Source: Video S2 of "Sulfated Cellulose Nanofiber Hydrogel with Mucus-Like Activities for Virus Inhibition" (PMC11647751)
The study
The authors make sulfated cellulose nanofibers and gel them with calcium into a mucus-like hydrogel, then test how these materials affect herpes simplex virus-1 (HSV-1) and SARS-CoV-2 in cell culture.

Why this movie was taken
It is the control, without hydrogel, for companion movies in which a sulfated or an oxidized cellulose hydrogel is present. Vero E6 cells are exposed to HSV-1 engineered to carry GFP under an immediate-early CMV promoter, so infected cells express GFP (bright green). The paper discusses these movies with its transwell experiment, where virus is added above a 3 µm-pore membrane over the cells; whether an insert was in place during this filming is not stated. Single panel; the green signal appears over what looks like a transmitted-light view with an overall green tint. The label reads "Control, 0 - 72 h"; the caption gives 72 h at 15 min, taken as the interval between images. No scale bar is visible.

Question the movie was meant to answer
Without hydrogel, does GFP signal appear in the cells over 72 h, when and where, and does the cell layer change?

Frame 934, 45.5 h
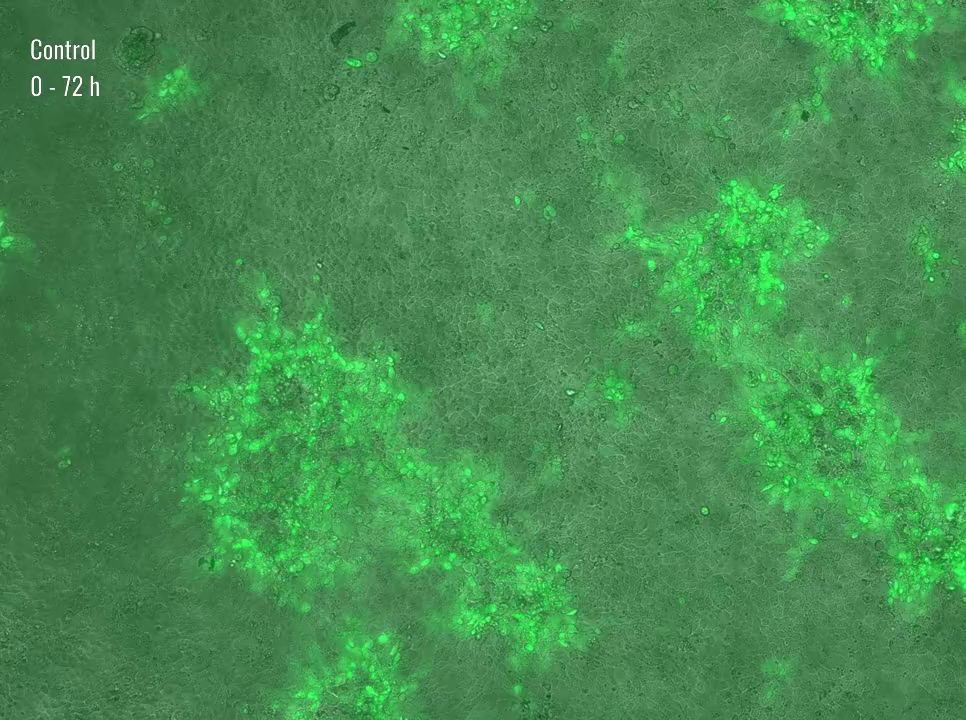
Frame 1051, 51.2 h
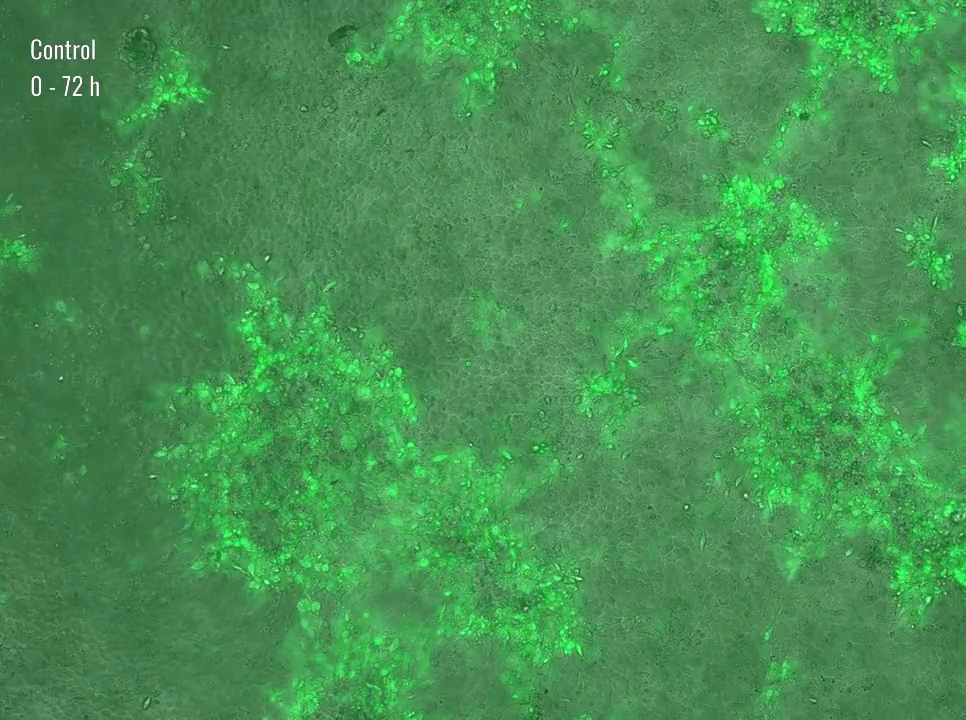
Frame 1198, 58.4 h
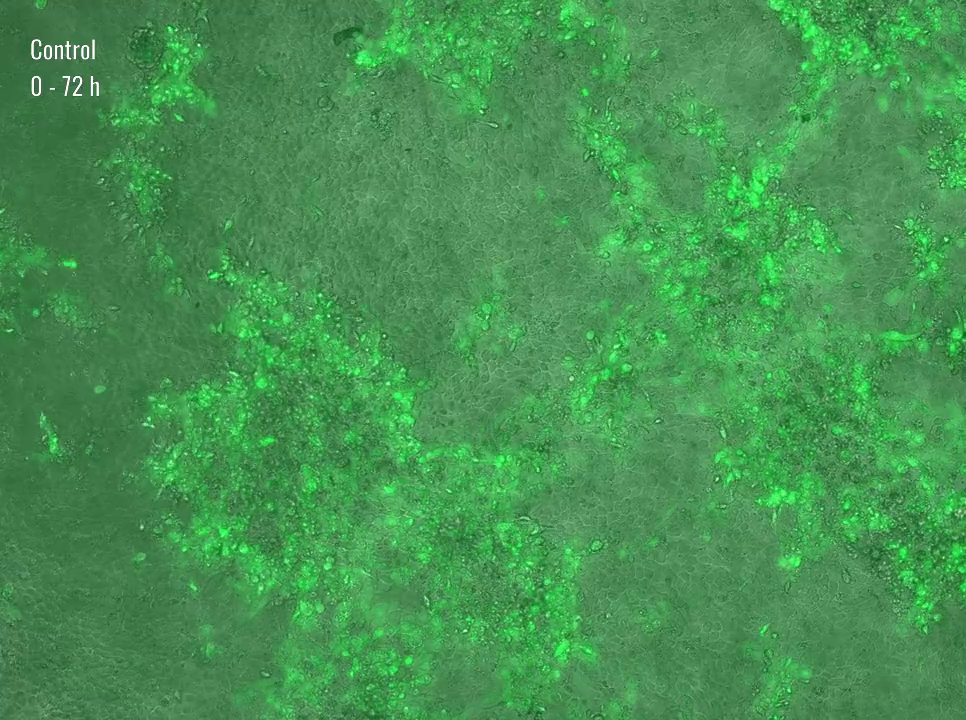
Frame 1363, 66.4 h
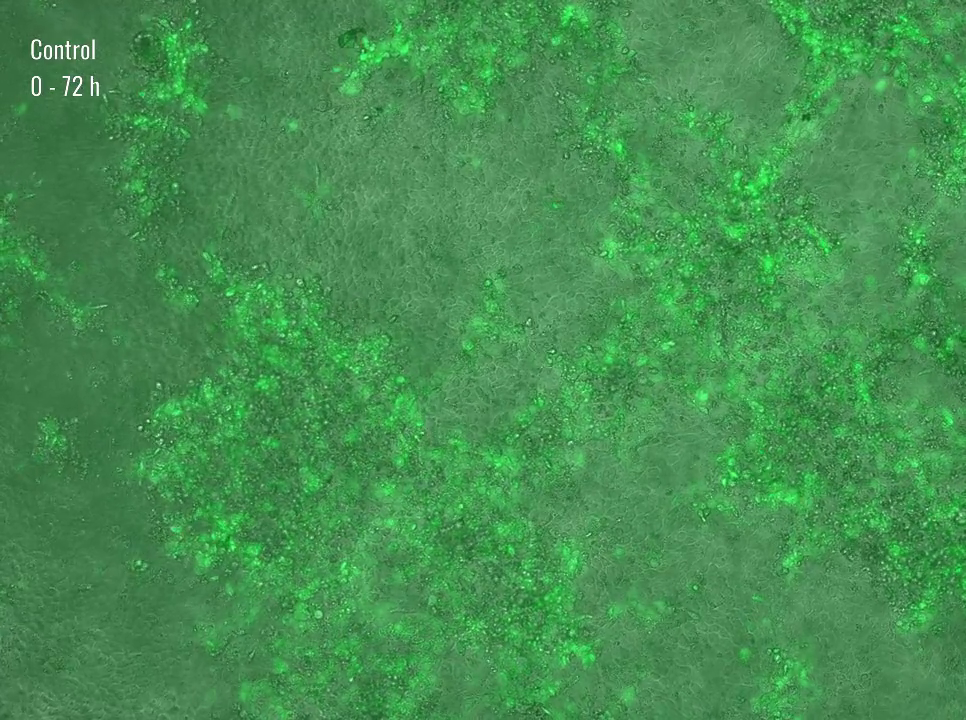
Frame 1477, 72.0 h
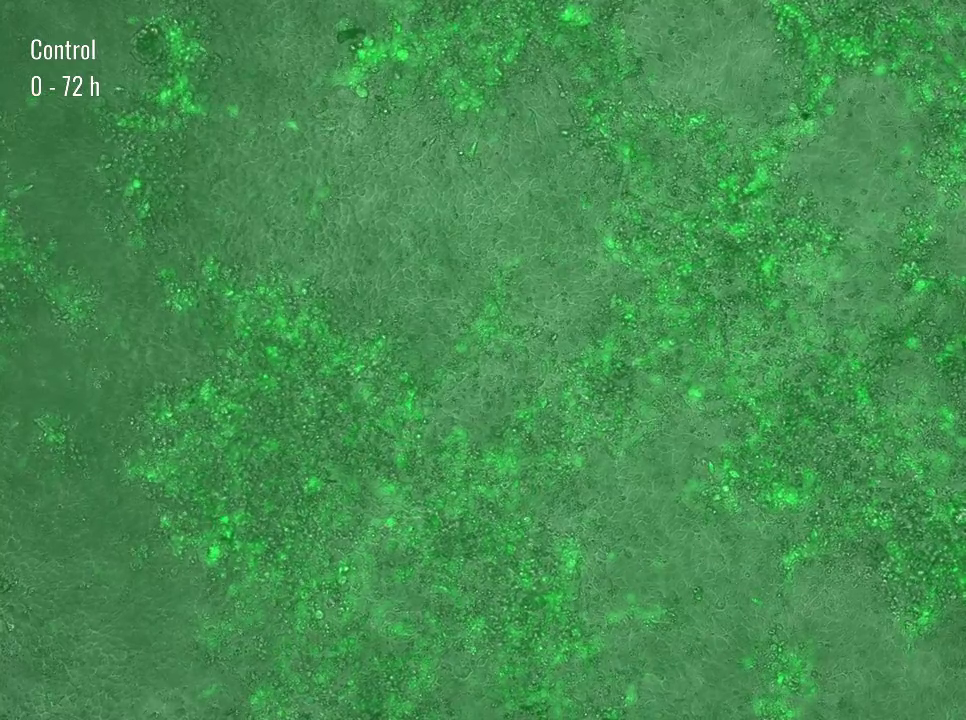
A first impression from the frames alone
An infection front stays almost fixed for about a day beside an intact, GFP-negative sheet. Seen: from 45.5 h the GFP-positive margin at this notch barely moves, while polygonal GFP-negative cells lie directly against it. By about 64 to 72 h the margin's own cells dim and fragment, yet few cells on the sheet side light up. Established: Vero cells do not make type I interferon, so the usual antiviral halo is not an easy explanation. Inference: candidates are interferon-independent signals from dying cells, exhaustion or density arrest of the sheet, decay of infectious virus, receptor loss, or infection with a silenced CMV reporter. The refocus at 45.5 h affects visibility but cannot explain a front that stays put afterwards.

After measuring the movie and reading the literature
Herpes plaque fronts stall beside intact cells
In one untreated culture, green herpes-infected patches spread steadily and then nearly stopped by about 58 hours, leaving roughly half the filmed field without detectable green signal while nearby uninfected-looking cells crept slowly towards the patches.

The tests that would name a cause, such as antigen staining, rechallenge and medium change, are not in this film, so cause is untested. The first report's boldest claim also has to shrink: only 3 of 19 notch margin points moved 6 px or less from 46 to 72 h, and 31 of 462 points in the field did so.

What holds is a general stall. HSV-1 fronts in this one control field spread at 3–4 px/h into the late thirties of hours, slow to about 1 px/h by 50–58 h and end near zero. From 58 to 72 h, 325 of 462 margin points advance 6 px or less. About half the field ever becomes detectably green, at any of five thresholds. The notch is an early example: two of two kymograph lines level off at 42–45 h, while fronts elsewhere continue to about 55–58 h.

Drift and refocus do not explain this: the view shifts by 0.2 px or less, and the notch stops before or at the refocus. Never-green sheet keeps its bright-field texture while cells that turn green roughen, which argues against widespread silent infection. The small patch by the notch does roughen in the last hours, so infection there is not excluded.

The sheet is not passive. It moves towards plaques in 354 of 445 windows within 50 px, at a mean of 0.49 px/h, against −0.08 to 0.13 for flipped or rotated margins, and does so in the OCNF well too. Stretches with more inflow later advanced slightly less (Spearman −0.23, 95% −0.38 to −0.06), a weak link partly confounded by merging plaques. The flow is too slow to stop the earlier front alone, and may be only the closing of space left by rounded cells.

Falling permissiveness of an old, crowded sheet, spent medium and dying margins seem likeliest, about 50%. Crowded slow HSV-1 targets are known to light up less often. Against it, OCNF fronts still moved when control fronts were slowing, and a crude packing measure predicted nothing. A soluble signal remains open, since Vero E6 can secrete IFN-lambda.

The paper uses the films only for time of first infection; Fig. 4 and Fig. S11 show endpoints, and the PBS endpoint looks more widely infected than this field. The nearest opened work covers HSV-1 cell state, HSV signalling ahead of plaques, and Listeria mounds. The combination of stall and inward flow was not found in ten searches, but rests on one control well and one partial repeat.

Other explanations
1. Drift, refocus or threshold artefact: about 5%. Against: shift 0.2 px or less, stop before or at refocus, levelling at five thresholds.
2. GFP-silent or dim infection beyond the margin: about 15%. For: GFP dims overall, no antigen stain, and texture beside the notch rises late. Against: never-GFP sheet elsewhere stays flat while cells turning green do not.
3. Soluble or contact signal from infected cells: about 20%. Vero E6 lacks type I interferon but secretes IFN-lambda after hantavirus, so an interferon-like halo is not excluded. HSV paracrine signalling ahead of plaques stimulates host DNA synthesis; in that paper those cells are later infected. No graded refractory ring was measured.
4. Mechanical containment by the inward sheet as main cause: about 10%. For: directed flow in two wells and its weak link to less advance. Against: too slow, and it may just be closure of space left by rounded cells.
Exhaustion, density and virus decay cannot be separated here.

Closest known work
Nearest, opened: PMC5676043 (passages read): HSV-1 gene expression starts less often in crowded, slow cells; same virus and plausible mechanism, but single-round infection, no plaque front.
PMC4621119 (passages read): HSV plaques, mainly RPE with confirmation in Vero, signal to uninfected cells ahead of the front; the effect is host DNA synthesis and those cells are later infected.
PMC9257086 (passages read): uninfected MDCK cells move towards Listeria foci, squeeze out infected cells and limit spread; same inward motion, different pathogen and cell.
PMC2887373 (passages read): IFN-lambda in Vero E6 after hantavirus.
PMC8608315 (not opened, abstract opening only): model of interferon-controlled RNA-virus plaque growth.
Left as new: measured slowing of HSV-1 fronts on Vero E6 together with inward sheet flow. Ten searches did not find it, which is limited evidence.

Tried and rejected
Drift and refocus and a single-threshold effect: rejected. A whole fixed notch: rejected, 3 of 19 points moved 6 px or less. Notch as unique: rejected, 31 of 462 points qualify, 28 of them elsewhere. Sheet inflow as sole cause: too slow; the tracker recovered an imposed 3,2 px shift. Local packing as predictor: no difference, proxy untested on a known case, so not evidence of absence. First flow run with half-hour whole-pixel steps set aside, because slow motion rounds to zero.

